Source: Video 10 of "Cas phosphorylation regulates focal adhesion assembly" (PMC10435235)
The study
The authors use live imaging, gene tagging, siRNA and inhibitors to study how cultured human cells build integrin-based adhesions to the extracellular matrix, and what the adaptor protein Cas (p130Cas/BCAR1) and its signalling partners do in this.

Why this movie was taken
SOCS6 is part of a ubiquitin ligase complex, CRL5-SOCS6, known from earlier work to target activated Cas for degradation. The movie compares cells with and without SOCS6 siRNA as they attach and spread. The cells are MCF10A, a human mammary epithelial line, with Cas tagged at its own gene with mScarlet (Cas-mSc) and with added YFP-vinculin. Left panel, control siRNA (siCtrl); right panel, SOCS6 siRNA (siSOCS6). By the colours stated for the paper's similar movies, magenta is Cas and green is vinculin; overlap looks white. TIRF microscopy, which shows only the part of the cell close to the glass. The coating is probably collagen I (not stated in this caption). Frames 15 s apart; no clock is printed. Scale bars 10 µm, one per panel; the panels differ in size.

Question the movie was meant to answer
Does SOCS6 siRNA change cell spreading, or where and when Cas and vinculin appear at the cell base?

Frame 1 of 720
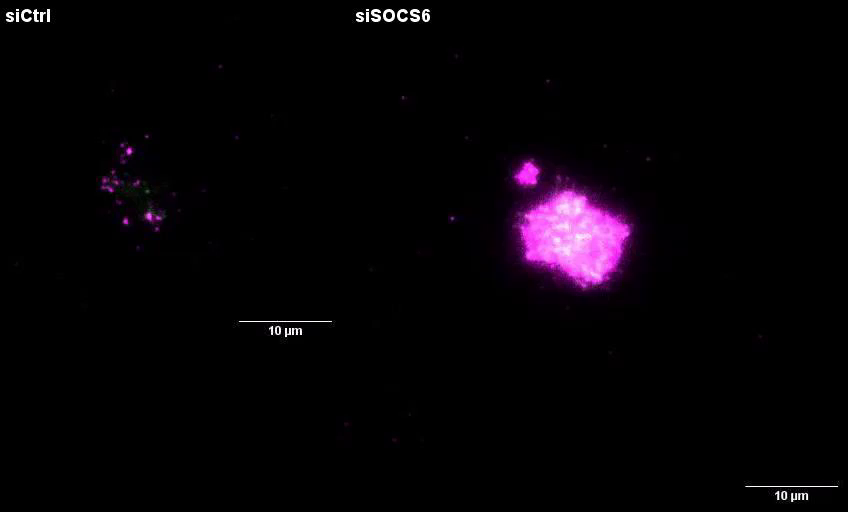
These mammary epithelial cells are just starting to grip the matrix. Integrins in the basal membrane bind the coating, probably collagen, and cluster. The clusters gather adaptors such as Cas, which Src-family kinases phosphorylate to promote Rac-driven protrusion, and vinculin, which ties talin to actin and strengthens links under load. In earlier work, CRL5-SOCS6 bound phosphorylated Cas and sent it for degradation, so depleting SOCS6 should let active Cas persist, perhaps changing how adhesions form and how far the cell spreads.

The control cell has barely touched down: Cas sits in scattered puncta across a patch under 10 µm wide, with only faint vinculin among them. These puncta could be first integrin clusters or just small points of membrane contact. The SOCS6-depleted cell already presses a continuous, ragged-edged base about 12 µm across onto the glass. Cas fills it, with paler central patches where vinculin probably overlaps, but neither marker yet picks out separate elongated adhesions. A small Cas-rich island beside it may be another contact of the same cell or a fragment.

This contrast cannot yet be credited to SOCS6 loss. The cells may have landed at different times, and closer contact alone brightens a TIRF signal; Cas level and display scaling may also differ.

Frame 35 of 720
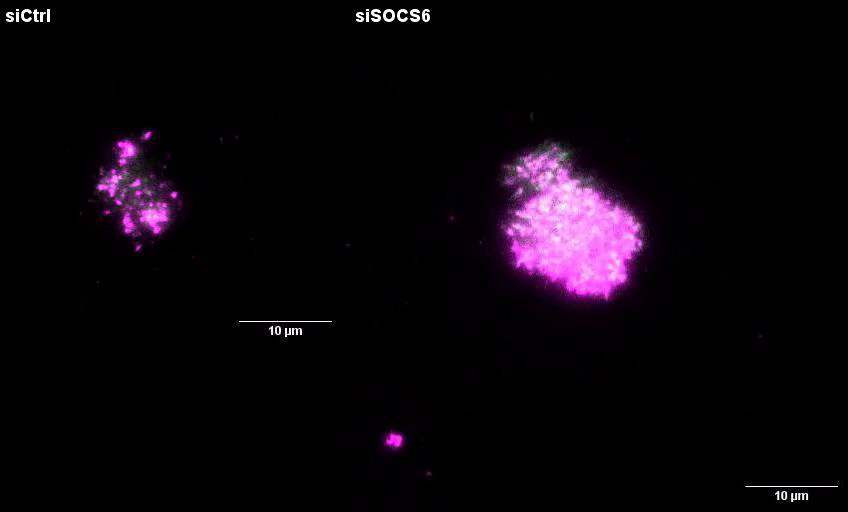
Both cells are strengthening their grip over about 2 minutes (each 15 s image is held for about four movie frames), in different ways. The control cell adds contacts mostly within the area it already touches: Cas clusters brighten, multiply and begin to merge while its outline hardly widens. This looks like integrin clusters recruiting more Cas, with faint vinculin still lying between them.

The SOCS6-depleted cell spreads outward quickly, its main footprint widening from about 12 to 14–15 µm, or roughly 1 µm per minute at each edge. The Cas-rich island enlarges and joins it at about 1 minute, so it was probably another contact of the same cell; Rac-driven actin protrusion likely filled the gap. In the last image, that region resolves into Cas puncta with vinculin among and beyond them. Vinculin may be joining young adhesions there, but the Cas haze drops across the whole cell in that single image, so a focus or TIRF shift probably unmasked them.

A separate Cas-rich contact in this panel grows from a speck to about 2 µm, perhaps another cell landing. That shows landing times vary, so faster spreading still cannot be credited to SOCS6 loss.

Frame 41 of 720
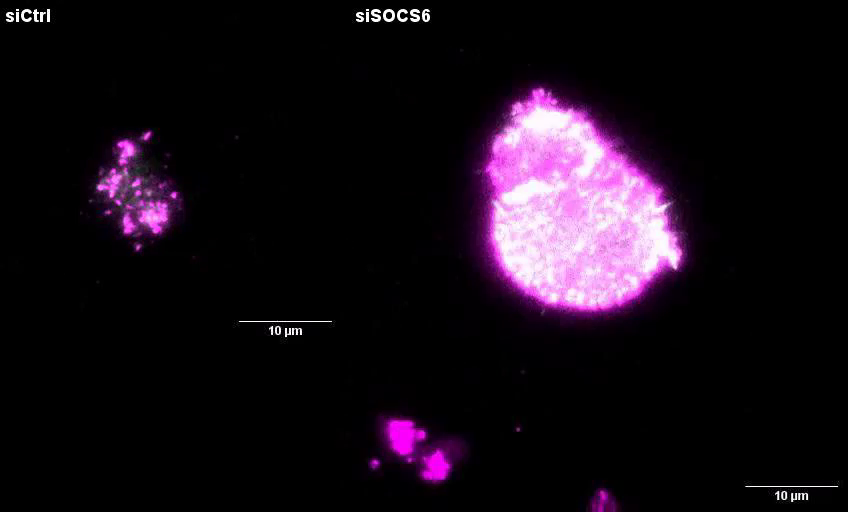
The SOCS6-depleted cell now shows a much larger base close to the glass, but this is a break in the record rather than protrusion seen happening. Its footprint goes from roughly 15 × 17 to 22 × 25 µm between two successive images. One edge would have to advance about 6 µm in 15 s, where edges had been moving about 1 µm per minute. Neighbouring contacts also enlarge or appear in the same step, and the Cas and vinculin pattern is rearranged throughout. Refocusing alone could widen and brighten the base but would hardly rearrange it, so recording probably also paused; some minutes of spreading may be missing, and this panel's clock is uncertain from here.

The cell is in a more advanced state after the break. Vinculin overlaps Cas in spots near the margin and in thick bands around the former island, as expected if actin pulling had recruited it to contacts that began Cas-rich, though both signals approach saturation. The short spikes on one flank may be filopodia or small adhesions.

The control cell, recorded separately, keeps the same outline and Cas clusters, with vinculin still faint, so its adhesions have not visibly advanced.

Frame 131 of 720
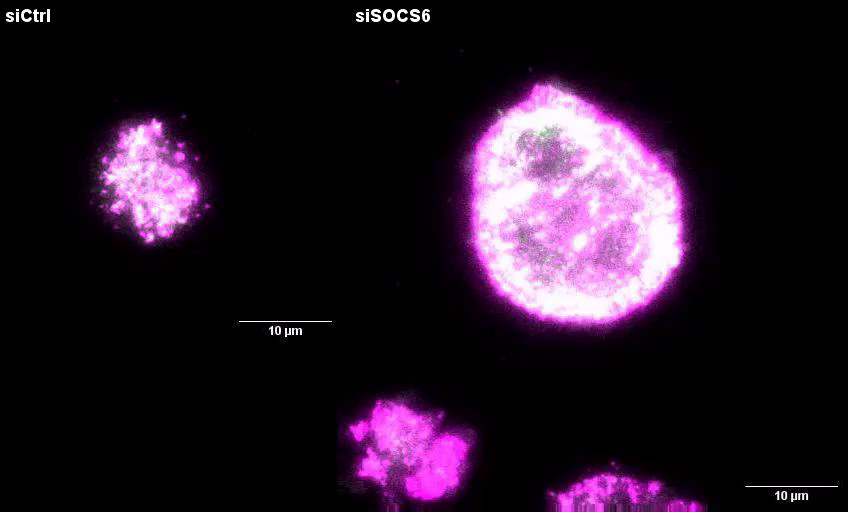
Over these 5 minutes, both cells move beyond first contact. The SOCS6-depleted cell widens slowly by 2–3 µm, to about 24 × 26 µm, and rounds up as its flattened flank fills in. The large base persists, so it reflects real contact, whatever focus added to its sudden appearance. Cas and vinculin increasingly overlap in a thick peripheral band, while inner patches dim, first at the former island and then elsewhere. New adhesions probably form behind the advancing edge as inner ones disassemble, though membrane lifting off the glass would also dim them, and saturation hides individual adhesions.

The control cell's base widens only to about 11 × 13 µm, but vinculin now joins many of its Cas clusters, gradually over the interval. Cas was there first: across its base, vinculin reaches half its peak a median of about 1.5 minutes after Cas does, so vinculin probably arrives as the clusters mature.

Late-landing contacts in the depleted panel enlarge severalfold, still Cas-dominated with patchy vinculin. They fit the same Cas-first order and spread more than the control, but one control cell cannot establish a SOCS6 effect.

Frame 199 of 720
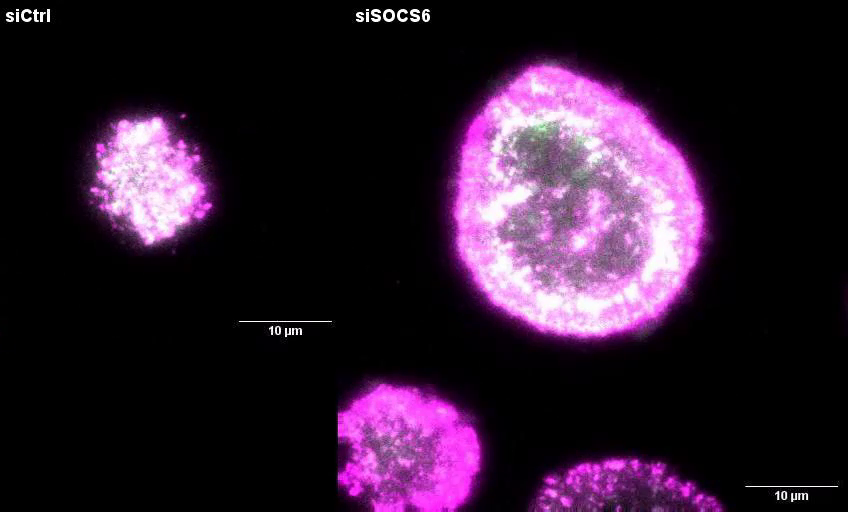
The SOCS6-depleted cell keeps spreading in nearly all directions, widening over 4 minutes by 3–4 µm to about 27 × 30 µm, and its base sorts into zones. Cas dominates an advancing outer rim, while vinculin overlaps it mainly in a band farther in, strongest about 5–6 µm behind the edge and joined to the rim by a few radial streaks. This fits Cas gathering in young integrin clusters behind Rac-driven protrusion, with vinculin joining as actin pulls on them. That lag is not the whole story: along the upper flank, overlap fades within ground already covered, so vinculin may also leave there, or saturation may simply have eased. The centre keeps dimming, from adhesion loss or membrane lifting.

The neighbouring contacts become rounder, with Cas at their margins, dim middles and little vinculin, so ring-like spreading is not unique to this cell.

The control cell widens by only about 1 µm as vinculin strengthens over its inner Cas clusters, leaving peripheral puncta Cas-dominated. Both conditions thus show Cas outside vinculin; the visible difference is extent of spreading, still possibly timing.

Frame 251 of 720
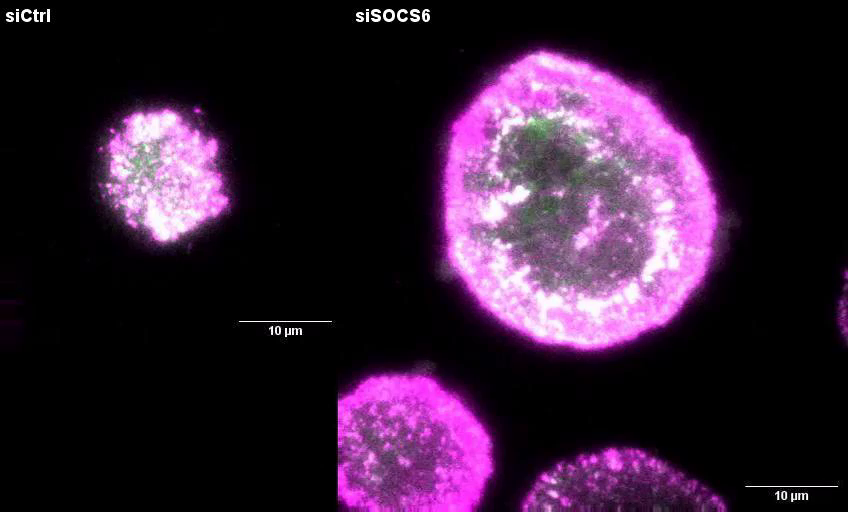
The SOCS6-depleted cell keeps spreading without moving its inner adhesions. Over 3 minutes its base widens steadily from about 27 × 30 to 30 × 32 µm, yet the large Cas-vinculin patches stay almost where they were as the Cas-rich rim moves away from them. That fits adhesions anchored to the matrix beneath an advancing Rac-driven edge. Vinculin only partly keeps pace with the rim, so the band probably includes older adhesions left behind. It also breaks into separate patches, and dim gaps open along the upper flank, supporting the earlier idea of local adhesion loss, though membrane lifting remains possible. Short-lived faint veils beyond the edge are probably ruffles.

The control cell grows by less than 1 µm. Its Cas and vinculin images separate for about 30 s and then realign with the whole base displaced by about 1 µm, so this is a shift between channel exposures and not molecular movement. Late on, its interior loses Cas, leaving faint vinculin, a weaker version of the clearing seen earlier in the depleted cell. This suggests a shared sequence, with timing or SOCS6 loss setting the difference.

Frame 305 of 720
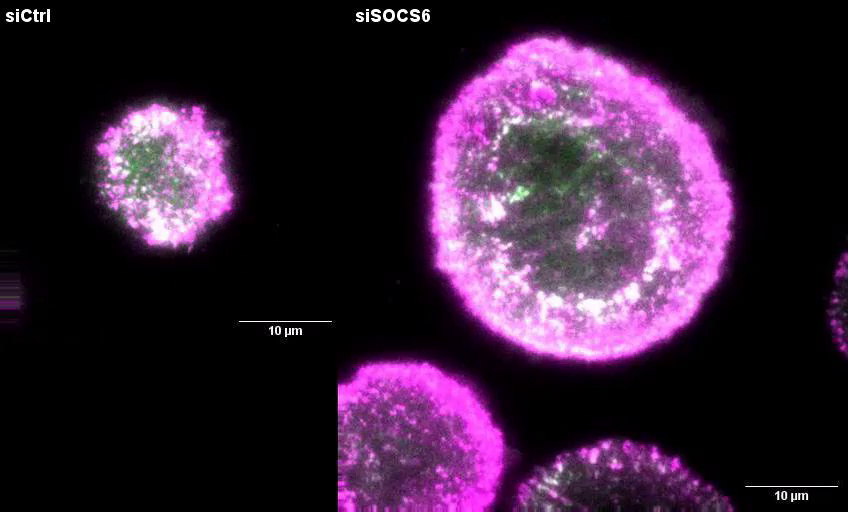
The SOCS6-depleted cell now dismantles adhesions behind a rim that keeps advancing. Over about 3 minutes its base widens steadily from about 30 × 32 to 32.5 × 35 µm, while the large inner Cas-vinculin patches stay in place but shrink and break into dots. The Cas-rich rim also clears along its inner side, most clearly on the upper right flank, so it appears to be renewed as new contacts form outside and older ones lose Cas. Membrane lifting could contribute, but one inner patch loses nearly half of its Cas contrast within about 2–3 minutes while its vinculin holds, and a patch beside it retains both. Uniform lifting or bleaching would hardly pick out one patch, so Cas probably leaves some aging adhesions before vinculin does.

The control cell widens by only about 1 µm, but its centre clears of Cas further, leaving weak vinculin inside a Cas-rich margin. That strengthens the case for a shared sequence reached at a smaller size. Cas therefore can leave adhesions when SOCS6 is depleted, though knockdown may be incomplete and dissociation need not involve degradation.

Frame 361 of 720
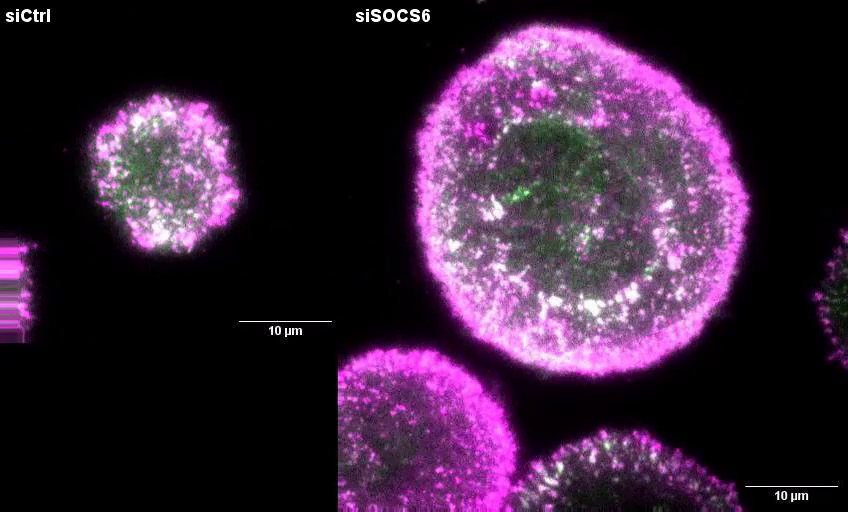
The SOCS6-depleted cell keeps spreading as its Cas-rich rim narrows. Over about 3 minutes its base widens steadily from about 32.5 × 35 to 36 × 38 µm, while the rim's inner side breaks into separate Cas puncta. New contacts therefore probably form outside while Cas leaves most sites behind, though easing saturation could sharpen this.

Some adhesions escape that turnover. The vinculin patch that was losing Cas gives up most of the rest but persists, thinning into a streak beside a neighbour that keeps both markers, so vinculin can outlast Cas, perhaps because tension holds it on talin and actin. Conversely, two Cas clusters behind the upper rim stay put without gaining obvious vinculin, so Cas-first sites need not mature on a fixed schedule.

The control cell widens by only about 1 µm, to roughly 16 × 17 µm, and its overlap patches also loosen into puncta. Another Cas-rich control cell advances at the panel edge, but too little is visible to judge its spreading.

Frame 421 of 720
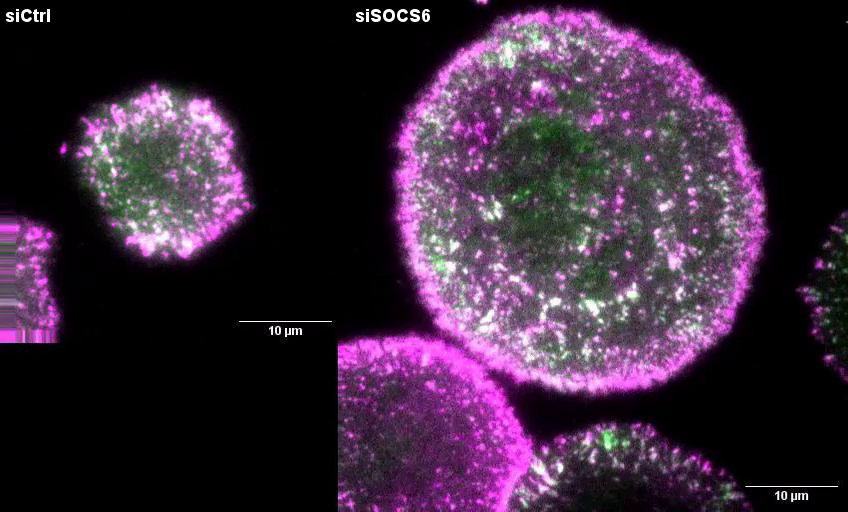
The SOCS6-depleted cell keeps pushing its edge outward while adhesions behind it mature into smaller sites. Over 3.5 minutes its base widens from about 36 × 38 to 40 × 41.5 µm, while the Cas-rich rim thins and breaks up along its inner side. Vinculin-rich spots emerge just inside the rim, clearest on the left and lower flanks late on, as expected if tension from actin recruits vinculin to sites that began Cas-rich. A neighbour keeps a thick Cas rim, so bleaching or defocus alone does not explain this thinning.

The long-lived vinculin streak, now almost free of Cas, weakens by roughly 40% but is still visible, so outlasting Cas seems to delay vinculin's loss rather than prevent it. Cas puncta also appear in parts of the cleared interior, so clearing is not strictly one-way; the membrane may be making new contacts there.

The control cell widens slightly faster than before, by 1–2 µm to roughly 19 µm, as Cas concentrates at its margin. The control cell at the panel edge advances nearly 3 µm, so brisk edge advance does not require SOCS6 loss, though whole-cell movement could contribute.

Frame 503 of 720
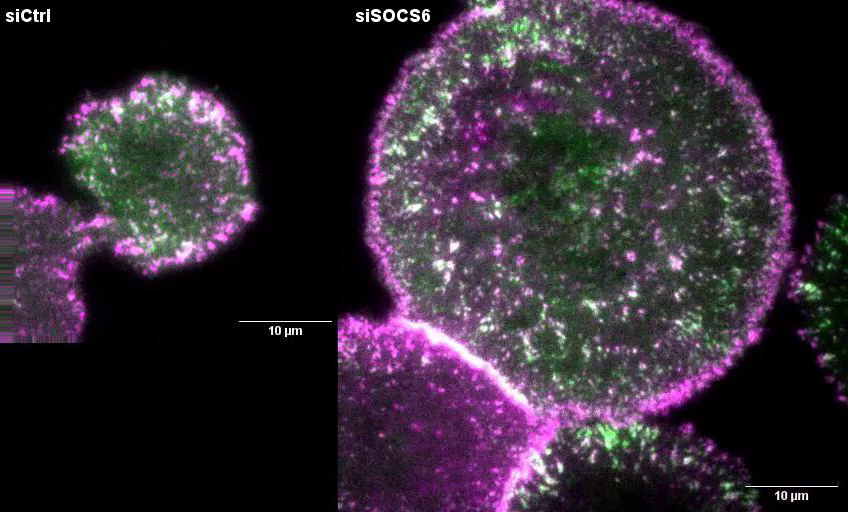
The SOCS6-depleted cell now meets its neighbours and probably starts building a cell–cell junction. Over these 5 minutes its base widens from about 40 to 46 µm, but where it meets the Cas-rich neighbour the shared border hardly moves, as in contact inhibition. Their rims merge within about a minute into a broad Cas band, probably overlapping lamellae. Vinculin rises there more gradually and stands out as a thin line about 2.5–3 minutes in, then intensifies. In other epithelia, tension on cadherin–catenin complexes recruits vinculin (PMC3215179), so this is probably an early adherens junction, though matrix adhesions lining up along both edges could also contribute. Stacked membranes would more readily explain the early band than this delayed, narrow line.

Along its free edge the Cas rim thins further, and many overlap sites behind it shrink. By the end it is just touching two more neighbours, below and to the right.

The control cell widens to about 21 µm, its margin Cas-rich around a vinculin-tinged interior. About midway through, its neighbour reaches it through a narrow, Cas-rich bridge. No vinculin line has formed there yet, but the contact is only 2–3 minutes old and narrow.

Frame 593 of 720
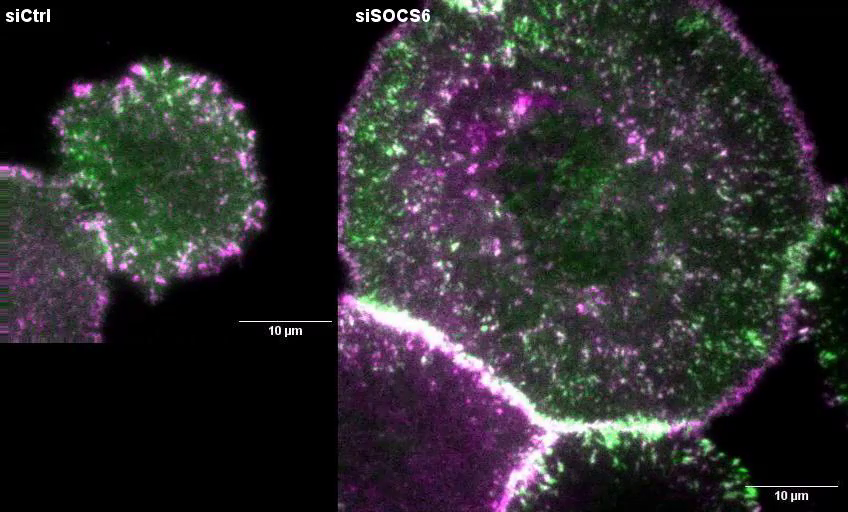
The SOCS6-depleted cell now extends its junctions as it keeps spreading. Over 5 minutes its base widens from about 46 to at least 52 µm. Along the lower neighbour the initial Cas-rich contact gains a vinculin line within about 1–2 minutes, which then lengthens, while the first line thickens. This repeats the order seen at the first border and strengthens the case for early adherens junctions. But that neighbour's margin already carried vinculin-rich adhesions and Cas persists there, so matrix adhesions may contribute. The right-hand neighbour touches within the first minute; there the Cas rim fades over the next few minutes and vinculin patches replace it, perhaps because contact halts protrusion.

Behind the thinning free rim, vinculin-rich spots with little Cas multiply on the left flank, fitting Cas leaving first, though Cas dims broadly, so bleaching may help.

The control cell reaches only about 23 µm, its Cas rim resolving into short, separate adhesions, some radially elongated. Its narrow bridge to the neighbour broadens into a Cas-rich border, and vinculin catches up there over the following 2–3 minutes, leaving a thin overlap line about 5–6 µm long. The control pair thus shows the same Cas-then-vinculin order, on a shorter border.

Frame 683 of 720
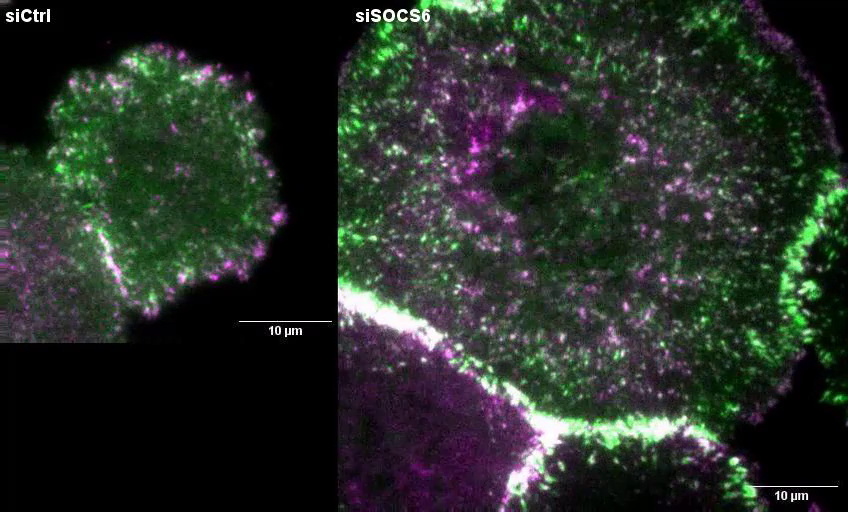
The control cell consolidates its border with the neighbour. Over these 5 minutes its thin Cas-vinculin line lengthens from about 5–6 to 8 µm, mostly in the first 4 minutes, and vinculin brightens along it. This is probably an early adherens junction. It began about 6 minutes after the first narrow bridge but only 2–3 minutes after a broad Cas-rich contact formed, about as quickly as the first border in the depleted panel, so its lateness more likely reflects when the cells met than SOCS6. The cell also widens to about 25 µm, with discrete Cas-rich sites still at its margin.

The SOCS6-depleted cell moves its free right edge about 2 µm while remodelling its borders. The first, thick line thins in its middle and breaks into vinculin-rich spots, so contact need not keep strengthening evenly. At the right-hand neighbour, vinculin patches grow into a jagged band with little Cas; spikes pointing across the border suggest actin pulling on junctions or on matrix adhesions beside them.

Elsewhere the Cas rim fades and vinculin-rich spots spread behind it. Their brightening argues against focus loss, though Cas bleaching could still exaggerate the shift.

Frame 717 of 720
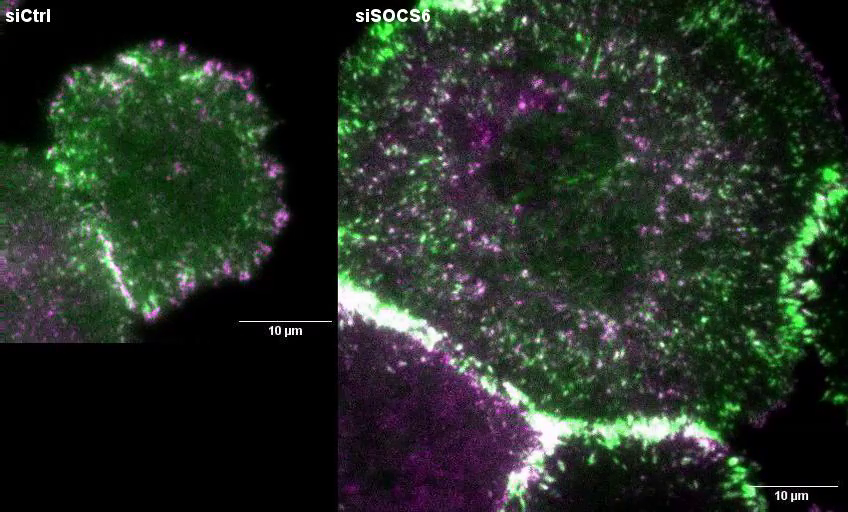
The control cell is still spreading over these 2 minutes, widening by about 1 µm at much the same pace as before, whereas the free edge of the SOCS6-depleted cell has almost stalled in the small gap by its right-hand neighbour. Crowding by neighbours is the likeliest reason for the stall, as its vinculin-rich borders hold.

The depleted cell mainly reorganises its interior. Beside its dim centre, the Cas-rich patch loses about a quarter of its signal and breaks into fewer puncta, whereas Cas-vinculin sites on the other side of the centre largely persist. Cas is therefore probably leaving this patch locally, or the membrane is lifting there, since bleaching alone would not be so selective. Fine vinculin streaks sharpen under the centre, perhaps adhesions elongating along tensed actin bundles.

The control cell's junction-like line stays narrow and lengthens only slightly, to about 9 µm, while discrete Cas sites remain at its margin.

The depleted cell thus ends about twice as wide, with a more advanced interior. Both cells share Cas-first adhesion and later Cas clearing, so the movie suggests altered extent or timing, but cannot establish SOCS6 as the cause.

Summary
As these epithelial cells settle, integrins bind the matrix and cluster, and Cas and then vinculin join. Phosphorylated Cas is known to promote Rac activation (PMC2553404), while vinculin strengthens loaded talin–actin links. Each 15 s image is held for about four frames, so the movie covers about 42 min. The control cell begins with Cas puncta and gains clear vinculin overlap by about 7.5 min. The SOCS6-depleted cell starts with a 12 µm base and jumps from about 16 to 23 µm between two successive images near 2 min, so refocusing or missing time breaks its record. By about 18 min its Cas-rich rim advances ahead of inner Cas–vinculin patches, which stay fixed and break up, so new adhesions probably form outside as older ones disassemble. The control cell clears Cas centrally at a smaller size. From about 25 min the depleted cell meets neighbours, and vinculin lines appear along the borders; the control cell forms one from about 33 min. By 42 min the depleted cell is about twice as wide and dominated by small vinculin-rich sites.

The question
Partly. The depleted cell is larger in every matched frame (1, 131, 305, 503, 717) and spreads faster than this control: after the break it widens from about 23 to 36 µm in 18 min (about 0.7 µm/min), while the control takes roughly 29 min to go from 12 to 25 µm (about 0.45 µm/min). But this control is slow. In the paper's Videos 1 and 7, cells without SOCS6 siRNA reach about 25 µm within roughly 8–22 min of touching down, so the depleted cell's pace lies within the range of controls. Its Cas rim is broader and more continuous than this control's (frame 305), though a neighbour in its own panel has only separate peripheral adhesions. The order looks shared: vinculin follows Cas by roughly 1–2 min in both panels, as far as saturation allows, and Cas later clears from the interior. With one fully visible control cell, unknown knockdown and Cas levels, a break in one record and different landing times, the movie cannot establish SOCS6 as the cause.

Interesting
First, one inner patch lost most of its Cas over about 5–6 min while its vinculin persisted, halving only at about 25 min (frames 251–471), so tension may hold vinculin after Cas leaves. Confidence is moderate for this patch, low as a rule. Tracking many adhesions, with and without myosin inhibition, would test it.

Second, Cas-rich cell contacts gained a vinculin line 1–3 min later, in both panels (frames 421–593). These are probably young adherens junctions, with Cas perhaps in neighbouring matrix adhesions; at the lower border, the neighbour's existing vinculin-rich adhesions confuse the order. Confidence is moderate in the order, low in the identity. E-cadherin and integrin labelling, plus calcium removal to disrupt cadherin, would separate them.

Third, a Cas-rich patch beside the depleted cell's centre stayed in place for over 20 min without obvious vinculin (frames 305–717), though it became more diffuse. It might be low-tension adhesions, perhaps resembling the clathrin-associated adhesions known in other cells (PMC10225744), or just close membrane. Confidence is low. A membrane marker and staining for phospho-Cas, active integrin and clathrin would help.

